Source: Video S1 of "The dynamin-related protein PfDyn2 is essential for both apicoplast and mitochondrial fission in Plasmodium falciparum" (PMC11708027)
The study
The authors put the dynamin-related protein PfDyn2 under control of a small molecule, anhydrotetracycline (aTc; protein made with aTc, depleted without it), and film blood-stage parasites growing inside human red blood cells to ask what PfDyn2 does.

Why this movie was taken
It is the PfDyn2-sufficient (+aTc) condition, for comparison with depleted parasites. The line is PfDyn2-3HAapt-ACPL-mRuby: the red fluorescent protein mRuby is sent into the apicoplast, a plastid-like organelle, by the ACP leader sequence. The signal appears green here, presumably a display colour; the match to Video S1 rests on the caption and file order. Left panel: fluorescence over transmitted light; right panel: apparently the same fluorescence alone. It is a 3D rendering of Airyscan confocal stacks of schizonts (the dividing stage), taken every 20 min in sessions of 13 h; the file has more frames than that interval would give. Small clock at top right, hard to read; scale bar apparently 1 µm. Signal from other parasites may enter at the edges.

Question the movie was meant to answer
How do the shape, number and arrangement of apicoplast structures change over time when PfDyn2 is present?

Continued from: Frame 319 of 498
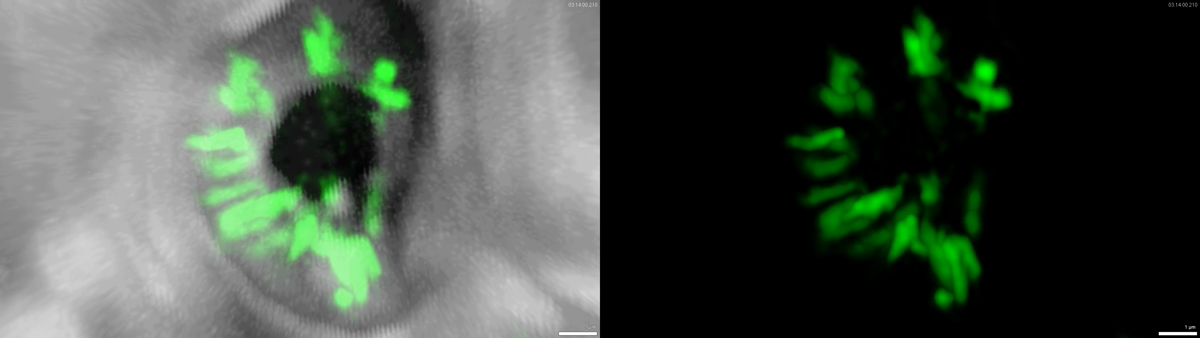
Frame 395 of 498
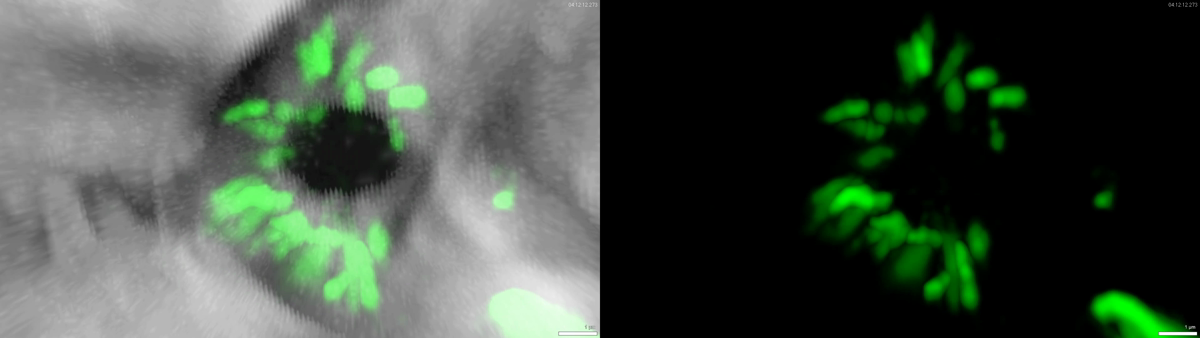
The apicoplast pieces are becoming more distinct around the hemozoin and then hold their places, consistent with most cuts being finished and individual plastids settling into daughter cells. This takes three 20 min steps (the clock reads about 3 h 33 min, 3 h 52 min and 4 h 12 min). Above the hemozoin, the three lobed groups loosen into separate rods and smooth ovals by the second step. On the flank, a bent piece at the first step gives way to beads and short rods. In the third step the whole crown changes far less than in any step before, so rearrangement is nearly over by about 4 h. The lower bundle stays dense, with lobes and rods that may overlap or still be joined.

Pieces stay about 1 µm long, with no clear shortening, so the change is mainly in spacing. The parasite probably rolled in the first two steps, so end-on viewing could make some rods look like ovals, and cuts cannot be counted. The crown has not dispersed, so there is no sign of merozoite egress. The outlying spot and large edge signal probably belong to neighbours.

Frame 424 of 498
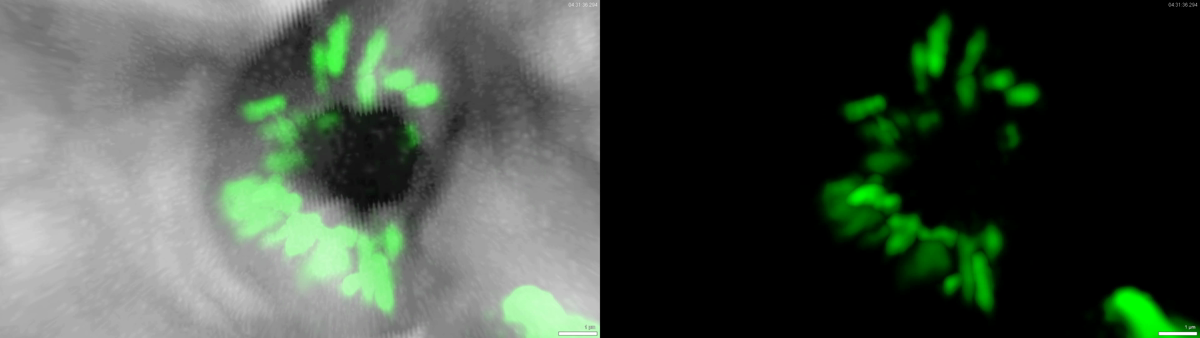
The apicoplast set appears to be settling, with little new division in one 20 min step (the clock appears to read about 4 h 31 min). Most pieces above the hemozoin and on the flank can be matched to their earlier positions, unlike the wholesale rearrangements around the time of division. This fits plastids that are mostly cut and held in place, probably by the forming merozoites around them.

The clearest change is in the uppermost clump, which opens into a long rod beside a slimmer, beaded one. This could be a late cut, or two plastids that have simply moved apart. The neighbouring slim rod and oval still touch end to end, so they may be two plastids or one unfinished division. The lower bundle keeps its dense rods, and its joins remain unresolved.

The crown stays gathered around compact hemozoin, so egress has not begun. The outlying spot has vanished without any change in the crown, supporting its exclusion from this parasite.

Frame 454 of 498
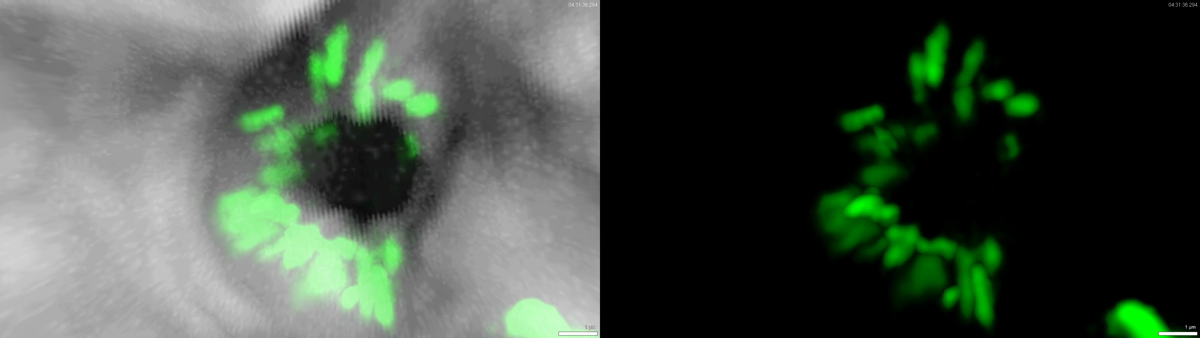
The apicoplast set has not measurably changed: the clock still appears to read about 4 h 31 min, and all the pieces drift smoothly together with the hemozoin, so this is the same stack tilted slightly, with no new scission or movement to report.

The long rod and its slimmer, beaded neighbour above the hemozoin stay distinct through the tilt, which modestly supports two separate plastids. The next slim rod and the oval at its inner end still touch, so an unfinished cut there remains possible. In the lower bundle, the two parallel rods at the tip keep a thin dark seam between them and are probably separate plastids lying side by side. The bundle's dim lobe seems to slide slightly away from the row of brighter lobes beside it, so part of the bundle's apparent continuity is probably overlap in depth. That row itself still shows no clear gaps, leaving its division unresolved.

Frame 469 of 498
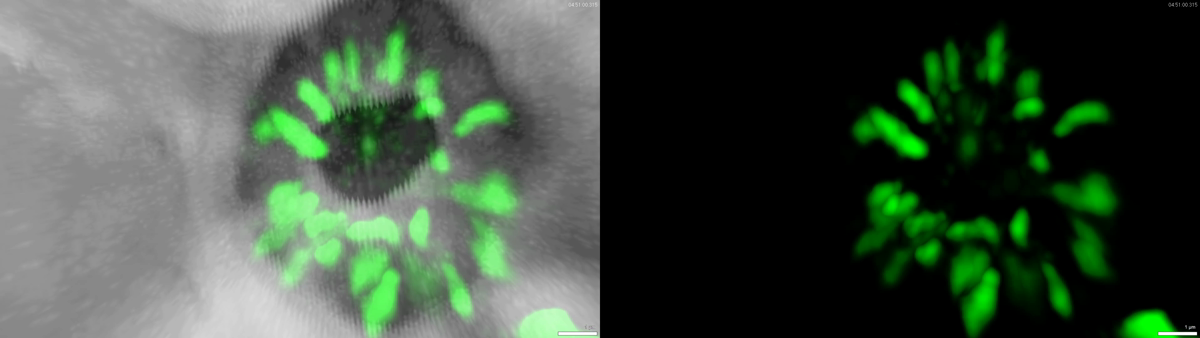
The apicoplast now looks like an almost complete ring of well-spaced rods and ovals around the hemozoin, the arrangement expected if each forming merozoite holds its own plastid. This arises in one 20 min step (the clock reads about 4 h 51 min); afterwards the stack is only tilted slightly. The flank that had looked nearly empty now carries several rods, while the dense lower bundle opens into distinct pieces.

So large a change after two nearly still steps, together with altered surroundings, suggests that the parasite rolled and exposed plastids that had overlapped or been hidden by hemozoin. The row I had left unresolved therefore probably contained separate plastids, although late cuts could also contribute. About 17 or 18 outlines are fully separate, and they contain roughly 26 to 33 bright peaks, within the 16 to 36 or so daughters known from other work (PMC7302870), but overlap prevents a firm count. Many rods are about 1 µm long.

A broad, bent piece below the hemozoin and a lobed cluster beside it could be unfinished divisions or touching plastids. The hemozoin remains central and the ring has not dispersed, so egress is not evident.

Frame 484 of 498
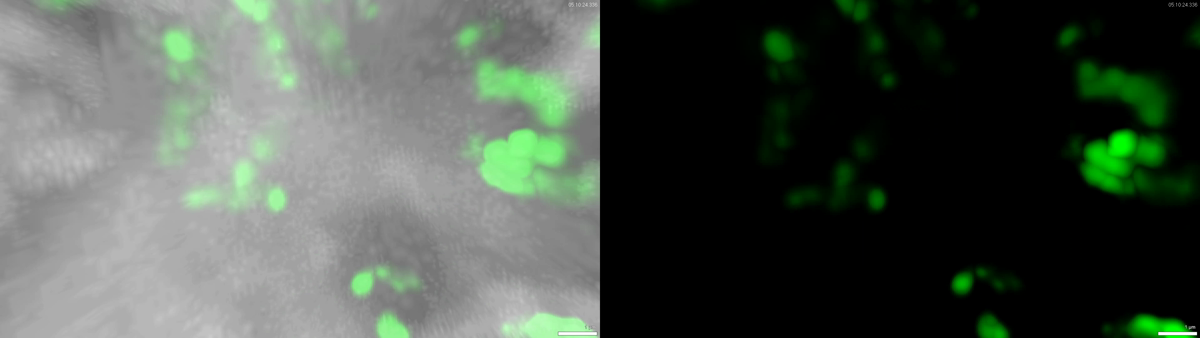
The schizont has most likely ruptured and released its merozoites, each probably carrying its own apicoplast. This happens within one 20 min step (the clock reads about 5 h 10 min). The ring of plastids, the compact central hemozoin and the dark parasite outline are all gone from their former place, and small ovals and short rods now lie scattered well beyond it. About half of the plastid signal is also lost from view, as expected if many merozoites left the imaged volume. The neighbour's signal remains at the edge, which argues against a simple shift of the field. The hemozoin is not seen anywhere, so the residual body that normally keeps it was probably carried out of view too.

In other live imaging, vacuole rounding to merozoite release takes about 8 minutes (PMC13183284), so the act itself falls between time points. This dispersal is the strongest evidence yet that many plastids were physically separate. When fission fails after loss of the apicoplast protein PfAnchor, merozoites instead stay clumped, most of them tethered by one shared plastid (PMC12083691).

A tight cluster of rounded lobes with thin seams could be merozoites still clumped together or a neighbouring schizont's plastids. Beaded, fainter trails may be several merozoites or motion during scanning, so one plastid per merozoite remains inferred.

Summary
The apicoplast, a plastid the parasite cannot make anew, must be shared among all daughter merozoites. mRuby fills its lumen and so reports its shape. With PfDyn2 present, it began as one broad, branched network around the hemozoin (0 h to 19 min). Between 19 and 58 min a side arm lost its thick link to the rest, leaving at most a faint thread. By 1 h 17 min other branches were thinner and beaded. At about 1 h 37 min the network parted near its centre into large, multi-lobed branches, and its largest connected piece fell from most of the visible plastid to about a third. Smaller pieces and short rods followed by 1 h 56 min to 2 h 16 min, and a crown of outward-pointing rods around the hemozoin by 2 h 54 min. From about 4 h the crown changed little until the parasite apparently rolled at 4 h 51 min, showing 17 or 18 separate outlines with roughly 26 to 33 bright peaks. By 5 h 10 min the ring and central hemozoin were gone and plastids lay scattered, most likely because merozoites had egressed. PfDyn2, membranes and merozoite boundaries were not labelled, so the cutting machinery and one plastid per merozoite are inferred.

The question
The movie answers clearly for overall shape and arrangement, and partly for number. A branched network loosens a side arm (frames 61–104), thins (127–154), splits centrally (155–183), breaks into smaller pieces (184–229), becomes a crown of rods (275–319), and appears as a spaced ring (469) before dispersing (484). Division therefore looks stepwise and uneven, with large branches first and small units later, as proposed from fixed schizonts (PMC10727503). Twenty-minute gaps, parasite rolling, depth blur and hemozoin absorption prevent exact counts, tracing of individual pieces or proof of each cut.

The PfDyn2-depleted movie (Video S2) gives the contrast. Its plastid also forms a ring of outward lobes around the hemozoin, but at 1 h 37 min to 1 h 56 min these are still essentially one connected mass. About half or more usually remains in one piece up to 3 h 33 min, although stricter brightness cut-offs split it further. No dispersal of separate plastids is seen, and the signal ends as faint specks around the hemozoin at about 5 h 30 min. This supports a need for PfDyn2 in cutting, more than in growth or placement. It is one parasite per condition, and the two clocks start at different stages.

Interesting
1. The loop's neck dimmed to about half its brightness one step before it separated, but the upper arm's link broke without such dimming. Narrowing may mark some cutting sites, or cuts may be faster than 20 min. Confidence is moderate for the neck, low for cause. Test: image tagged PfDyn2 with a plastid membrane marker every minute, and check whether it gathers at necks before they break.

2. Links went in order: the side arm first, then the centre, then cuts within branches. This fits branching-point fission, a primary cut into shared segments followed by secondary cuts (PMC10727503), perhaps with different timing signals. Confidence is moderate, because rolling may hide joins. Test: bleach mRuby in one branch and see which other branches dim, at successive stages, with and without aTc.

3. Rods pointed outward roughly two hours before dispersal, and the depleted plastid formed outward lobes without separating. Placement may therefore not depend on cutting. In fixed schizonts one branched apicoplast already contacts every outer centriolar plaque in early segmentation (PMC10727503), which could hold the crown. Confidence is moderate for the pattern, low for anchoring here. Test: co-image centriolar plaques and the inner membrane complex with and without aTc, then disrupt the contacts and see whether the crown still forms.

